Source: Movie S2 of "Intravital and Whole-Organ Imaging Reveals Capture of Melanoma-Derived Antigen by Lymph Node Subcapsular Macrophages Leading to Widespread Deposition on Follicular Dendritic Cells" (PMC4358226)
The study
The authors inject B16.F10 melanoma cells expressing a cytoplasmic tandem dimer Tomato (tdTom) fusion protein under the skin of the mouse footpad, and use the red protein as a traceable stand-in for tumour-derived antigen. They ask where and how such material collects in the lymph nodes draining the tumour.

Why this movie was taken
It is a high-resolution close-up from the basic description of red signal inside the tumour-draining popliteal lymph node, filmed by two-photon microscopy in a living, anaesthetised C57BL/6 mouse, about 30 days after tumour injection according to the text. Red is tdTom; arrows mark tdTom-positive structures. Green-blue cells are macrophages, apparently identified by autofluorescence. Some mice in this series also received vessel markers; whether any is visible here is not stated. Single panel. The printed clock (minutes:seconds) runs from 00:00 to 10:00; stacks were generally taken every 20 s. Scale bar 20 µm.

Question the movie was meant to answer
What shape do the tdTom-positive structures have, and do their shape or position change over time?

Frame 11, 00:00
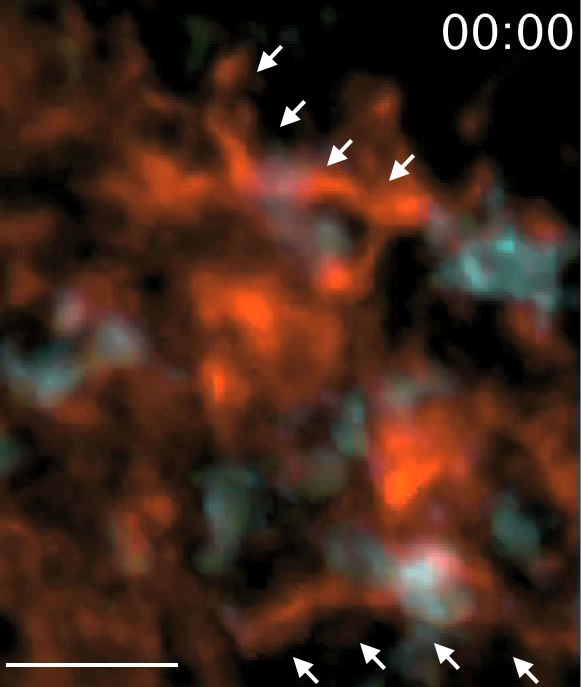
A lymph node draining a tumour filters lymph from the footpad. Lymph-borne material enters the subcapsular sinus, where macrophages sample it. In other work, these macrophages pass opsonised antigen to B cells, which carry it to follicular dendritic cells (FDCs), sessile stromal cells whose long processes display intact antigen for days to weeks. Here tdTom is made only by the melanoma, so its signal marks tumour-derived protein or tumour cells themselves, and the movie tests whether the carrier moves or stays anchored.

About a month into tumour growth, the node already holds abundant tdTom. Much of it forms a branching mesh rather than separate round cells: the arrowed strands are only a few micrometres thick, curve for roughly 20 µm or more, and border dark, unlabelled spaces, some wide enough for a lymphocyte. Denser patches about 10 µm across sit within the mesh, possibly cell bodies or folded processes. This architecture suits protein held on a stromal network, probably FDCs, better than intact melanoma cells, though macrophage processes or a few arrived tumour cells remain possible. Autofluorescent macrophages lie among the strands, and a few overlap with tdTom, which could mean uptake or merely close contact. One frame cannot yet show whether anything moves.

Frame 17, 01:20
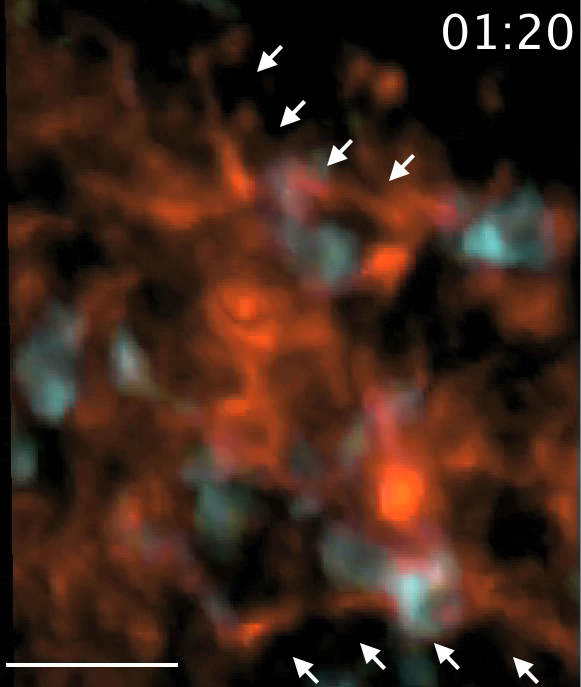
The tdTom network keeps its overall position while its fine parts deform within tens of seconds. The strands under both rows of arrows still run along the same borders, although the upper one dims and looks less continuous, so the carrier is anchored but not rigid. The central dense patch lengthens into a strand, then by 01:20 resolves into a curved, partly ring-like form. The lower patch narrows to a compact body about 6 µm across. A small tdTom-rich spot slides outward beside the macrophage it touched, by roughly 6 µm and in uneven steps, yet at 01:20 it still lies at or close to that cell's edge.

Unlabelled lymphocytes crawling through the dark spaces probably push flexible stromal processes aside. The spot could be a thick part of such a process shifting along the macrophage, or a motile cell carrying tdTom. Macrophages mostly stay put but reshape: one rounds up, another becomes more compact, and one beside the lower patch disappears, leaving a dark space. Slight focal drift could contribute to these changes, so neither macrophage departure nor antigen transfer is established.

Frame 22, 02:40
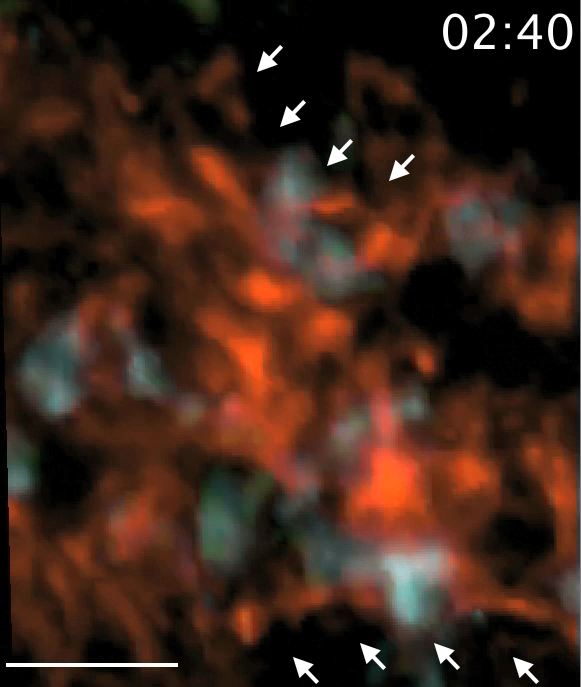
The tdTom-bearing network stays in place while its fine branches keep remodelling, strengthening the case for a flexible, anchored stromal carrier, probably FDCs. The curved strand beside the lower arrows persists throughout. In the centre, the ring-like form opens into a forked band by 02:00, then resolves into several bright patches by 02:40. The compact body below spreads from about 6 to 9 µm across, with irregular edges, as a folded process might when it shifts or enters the focal plane.

A dark slit beside the central macrophages becomes a rounded gap roughly 8–9 µm wide, and strands near the upper arrows form a loop around another dark space. Unlabelled lymphocytes moving through the mesh could produce both, though none is directly visible.

The tdTom spot against the central macrophages broadens and dims without leaving, which does not demonstrate uptake. Most macrophages hold their positions; the one at the far side of the gap dims and shrinks, partly perhaps from focal drift.

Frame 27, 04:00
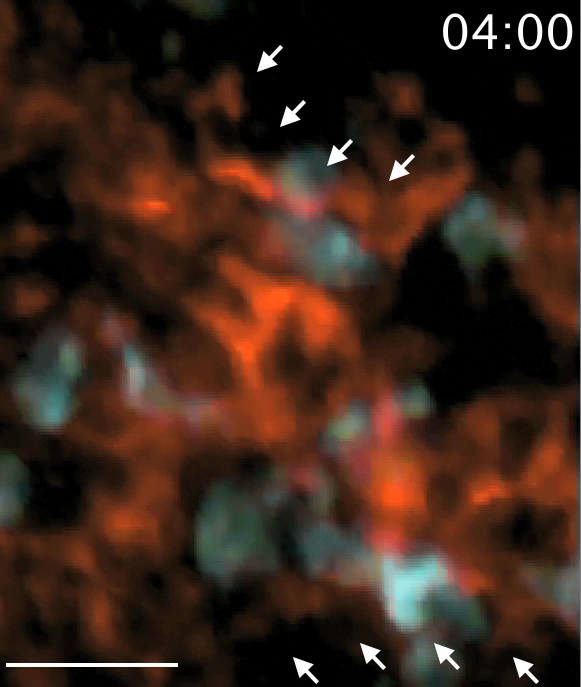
The tdTom-bearing mesh keeps its place while its processes rearrange around cell-sized spaces, and the separate central patches now look like parts of one branching structure. They join by 03:20, arch over a dark space by 03:40, and by 04:00 form forked arms around a gap roughly 6 µm wide. An unlabelled lymphocyte squeezing between flexible FDC processes could produce this, although a process tilting into the focal plane would look similar.

The largest change is beside the central macrophages, where the dark gap widens from about 9 to 12 µm and loses the small tdTom patches that stood in it. Several unlabelled cells, or a lumen coming into the plane, would fit better than one lymphocyte passing.

Not every strand persists: the one along the lower arrows breaks up after 03:00 and is nearly lost by 04:00, while more of a macrophage appears beside it. Within about a minute, bending or focal shift is likelier than antigen loss. The compact body narrows back to about 6 µm, so its earlier spread was reversible. Most macrophages hold position. The central pair separates into two clearer bodies with tdTom at their junction, consistent with contact or uptake, but no transfer is visible.

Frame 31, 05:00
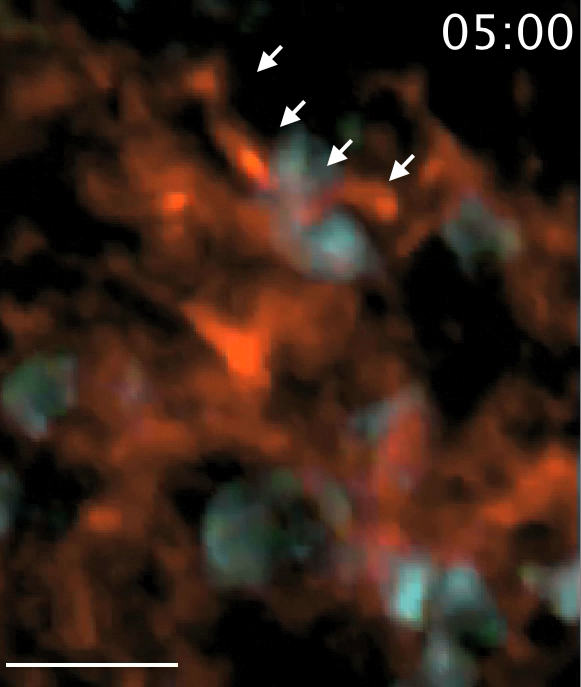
The tdTom carrier again behaves as an anchored network with pliable arms. The central branch point stays within about a micrometre, while the arch beside it fades to a diffuse veil by 04:40 and the remaining arm and junction thicken into a wedge roughly 12 µm long. A process folding toward its base, or tilting out of focus, would explain this better than antigen loss within a minute.

The strand near the upper arrows swings to a steeper angle while its inner end stays against the paired macrophages, like a flexible process hinged there. Passing unlabelled lymphocytes probably supply the push. The compact body below stretches into a dimmer strip between macrophages, so it is more likely a folded process than an intact tumour cell.

Macrophages are livelier in shape than in position: the brightest cluster resolves into separate bodies. The slender macrophage loses its extended form and nearly vanishes, and its neighbour dims and shrinks in the same 20 s step to 04:40, so both leaving focus is likelier than retraction. tdTom persists between the paired macrophages, still without visible transfer.

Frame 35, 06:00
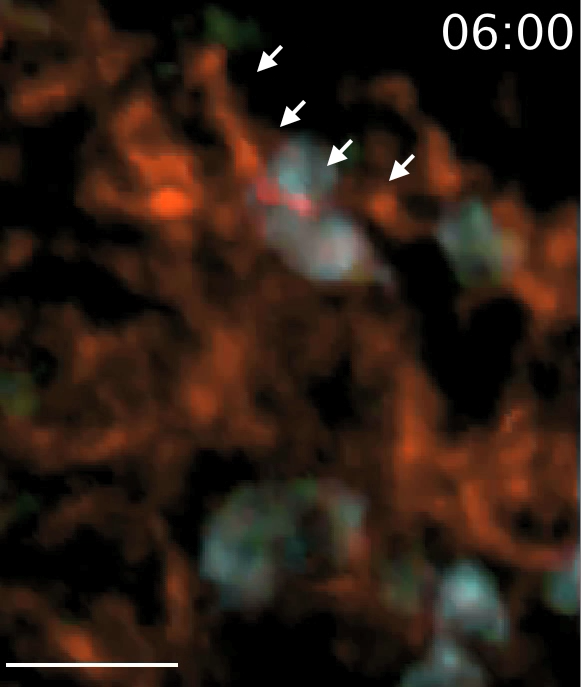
The tdTom network still looks like an anchored mesh, but a different slice of it is now probably being sampled. The central wedge shrinks to a small triangle by 05:20, breaks into a faint fork by 05:40 and is only diffuse signal at 06:00. Over the same 20 s step to 05:40, a macrophage far to its side and one of the brightest pair also fade. Between 05:00 and 06:00 tdTom falls by about half in the centre and 40% below, but by only about a tenth around the upper arrows. Such uneven, simultaneous losses fit a small focal shift or tilt better than bleaching, antigen clearance or cells leaving together. They also weaken my earlier reading of process folding at the central branch point.

Elsewhere the mesh persists: the strand under the upper arrows remains attached beside the paired macrophages, and tdTom narrows to a sharp line along their junction, suggesting a process held between them, though uptake remains possible. The mixed tdTom–macrophage body below gives way to a slim strand with little macrophage signal. Because the plane probably changed, that does not show whether their overlap was contact or uptake. Thin tdTom arcs now border lymphocyte-sized gaps, as FDC processes would.

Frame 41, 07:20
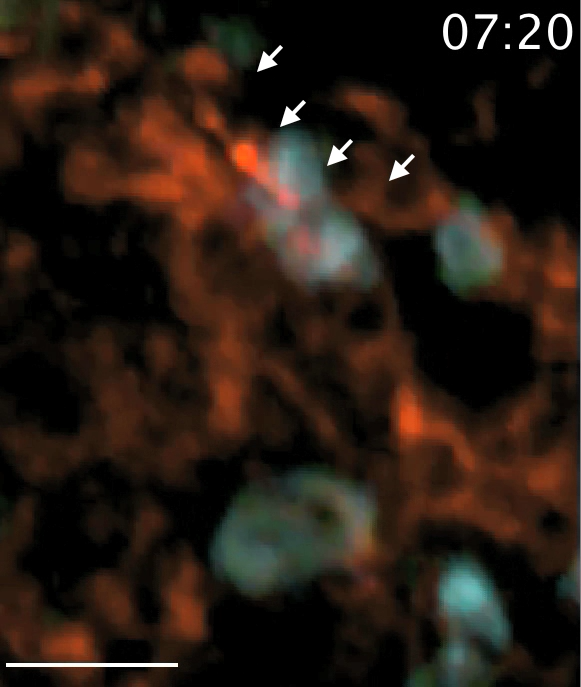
The tdTom carrier keeps its anchorage beside the paired macrophages while tdTom along the attached process redistributes. By 06:20 the strand under the upper arrows and the line at the macrophage junction form one continuous process. Its outer part then thins as a bright swelling roughly 3 µm across builds beside the upper macrophage by 07:00, still joined to the junction by a short tail at 07:20. A flexible process, probably from an FDC, may be folding or bunching there, although focal shift could contribute.

A tdTom patch also emerges within the lower macrophage's outline, faint at 07:00 and rounder at 07:20. It strengthens the possibility of uptake, but a process lying above or below the cell would look the same. The isolated bright tdTom spot nearby persists to 07:00, then is lost in one step, more consistent with movement or defocus than degradation.

The large lower macrophage profile closes around a dark hole, as one cell enclosing unlabelled material or two touching cells would. Further along, the mesh draws into a fork beside a widened gap.

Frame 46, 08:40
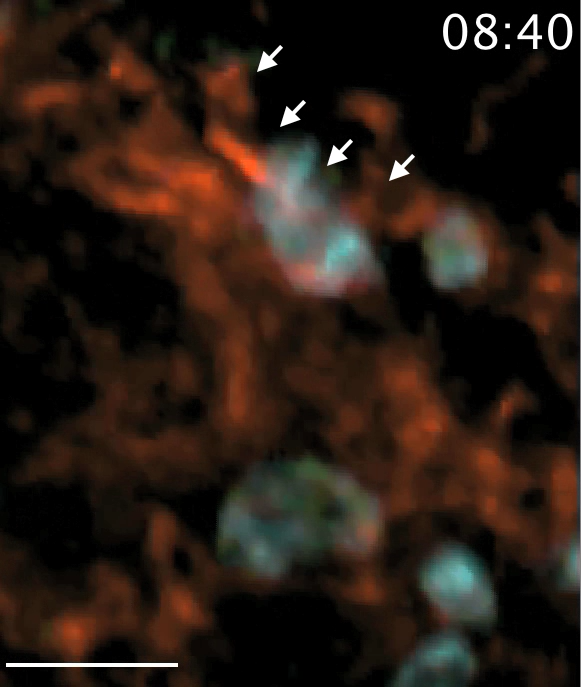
The tdTom process beside the paired macrophages straightens again, so the earlier swelling was a reversible deformation of an anchored structure. By 07:40 the swelling has drawn out into a smooth strand about 14 µm long, running into the macrophage junction. The junctional part fades by 08:00, but roughly 9 µm outside it persists to 08:40, still abutting the upper macrophage. A flexible FDC process unfolding along the cells would probably behave this way.

The isolated tdTom spot that had vanished returns within about a micrometre of its old place, faintly at 07:40 and sharply at 08:00, then fades again by 08:20. It had therefore probably slipped out of the plane rather than been degraded or carried off. The wedge beside the large dark space holds until 08:00, then spreads into diffuse mesh, by refolding or focal shift.

The tdTom patch within the lower macrophage's outline becomes a rim along its border by 07:40 and stays there. This weakens my earlier leaning toward uptake: a process or membrane lying against the cell now fits better, though peripheral internalised material remains possible. A smaller tdTom patch also stays on one flank of the large macrophage profile, equally ambiguous. Macrophages remain near their places while reshaping: the lower pair resolves into two rounder bodies, and the large profile flattens along one side.

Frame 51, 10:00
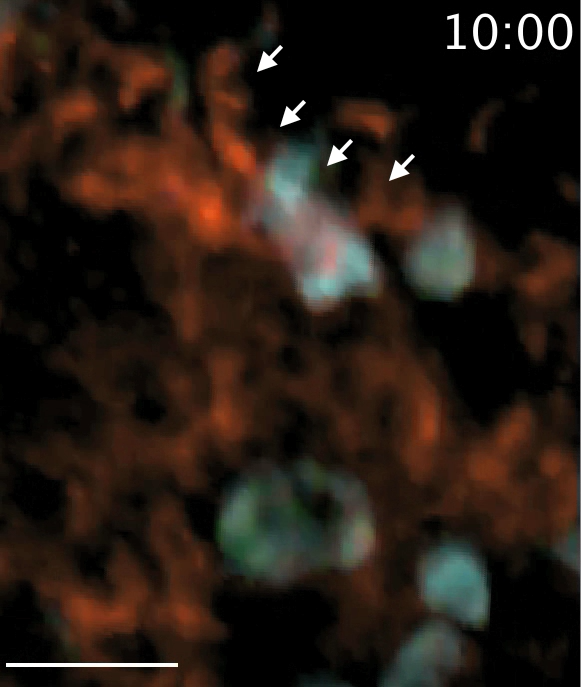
The tdTom carrier ends the ten minutes still a branching mesh, but a dimmer and sparser one in this plane than at the start, with less than half the original tdTom signal. Its processes keep bending and refolding. The process beside the upper macrophage shortens into a thick stub by 09:20, then draws out into a thinner, curved strand by 10:00 without leaving the cell's flank. The adjoining mesh goes from a loop around a slit to paired strands, then to a dense knot near the macrophages. Across the mesh, a sharp band returns at 09:00 where the wedge had blurred beside the large dark space, then dims again, so that structure had stayed put. These reversible changes resemble flexible stromal processes, probably of FDCs, jostled by unlabelled lymphocytes, more than crawling tumour cells, though focal shift contributes and no FDC marker confirms identity.

The tdTom rim on the lower paired macrophage does not last: by 10:00 the overlap lies mainly between the two bodies, so contact and uptake remain unresolved. Most macrophages hold position, and the large profile again shows a dark interior. The single one across the gap is an exception, creeping toward the pair; it has closed about 4 µm since 06:00, by slow crawling or tissue movement.

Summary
A tumour-draining node collects lymph-borne tumour material. In other work, sinus macrophages sample such material and B cells carry opsonised antigen to FDCs, which hold it on long processes; tumour-made GFP also collects on FDCs in other tumour-draining nodes (PMC8995528). Delivery had already happened here: at 00:00 tdTom fills a branching mesh among autofluorescent macrophages, with denser patches in the centre and below. From 01:20 to 05:00 the mesh remains, but its processes bend, fork and open around cell-sized spaces, as flexible stromal arms would if unlabelled lymphocytes, not seen directly, pushed past. A dark gap beside the central macrophages widens from about 9 to 12 µm between 02:40 and 04:00. The lower arrowed strand breaks up by 04:00, and the central wedge, bright at 05:00, is only diffuse signal by 06:00. In that minute tdTom halves in the centre but hardly falls near the upper arrows, while macrophages also vanish, which suggests focal shift or tilt rather than antigen clearance. A process beside the paired macrophages bunches at 07:00–07:20, straightens by 07:40, and still abuts them at 10:00. Most macrophages stay near their places while changing shape. The mesh ends reticular but with less than half its starting tdTom signal; bleaching alone cannot explain the uneven loss.

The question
Partly answered. The tdTom-positive structures are mainly irregular, branching strands a few micrometres thick, joined into a mesh with denser patches, rather than separate round cells (00:00, 02:40, 10:00). Parts of the mesh keep their place, most clearly beside the paired macrophages under the upper arrows (05:00, 07:20, 10:00), and a spot and a wedge reappear where they had been after vanishing or blurring (08:00, 09:00). Fine shape does change: strands bend, bunch and straighten, and the lower arrowed strand and central wedge disappear for good. The movie cannot separate true remodelling from focal shift, and the frames appear to have been shifted into register, which may hide lateral drift. In human lymphoid tissue the FDC network moves locally and in pulses at only about 0.3 µm/min (PMC9643435), so jumps of several micrometres in 20 s need passing cells, focal shift or another carrier. FDC identity is probable from shape and anchorage, but unproven without a marker.

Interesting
First, a tdTom process lies against the paired macrophages for most of the movie, with recurring overlap at their junction. This could be a stromal contact, transfer or uptake. In other work, sinus macrophages touch FDC processes and pass virus-like particles to them (PMC6901335). I am fairly sure of proximity, unsure of its meaning. Membrane-labelled macrophages, an FDC marker and finer z-sampling would distinguish these, and macrophage depletion would test function.

Second, the large macrophage profile, about 18 µm across, encloses dark spaces at 07:20 and 10:00 and carries a small tdTom patch on one flank from 06:20 to 09:00. It may be one phagocyte holding unlabelled cargo, such as a dying lymphocyte, or two touching cells. My confidence is low. Nuclear, membrane and apoptosis labels would decide.

Third, the dark region over 10 µm wide beside a macrophage near the upper arrows persists while its border changes, and that macrophage creeps about 4 µm toward the pair between 06:00 and 10:00. The region could be a vessel or sinus lumen, for which no marker is shown, or a pocket of unlabelled lymphocytes. In another movie of this study, labelled B cells crawl around and across tdTom-rich areas while the brightest tdTom bodies stay put, so lymphocyte traffic is plausible here. I am confident the space persists, not what fills it. An intravascular dye, a lymphatic marker and labelled B cells filmed at this resolution would test this, and whether lymphocyte passage deforms the mesh.

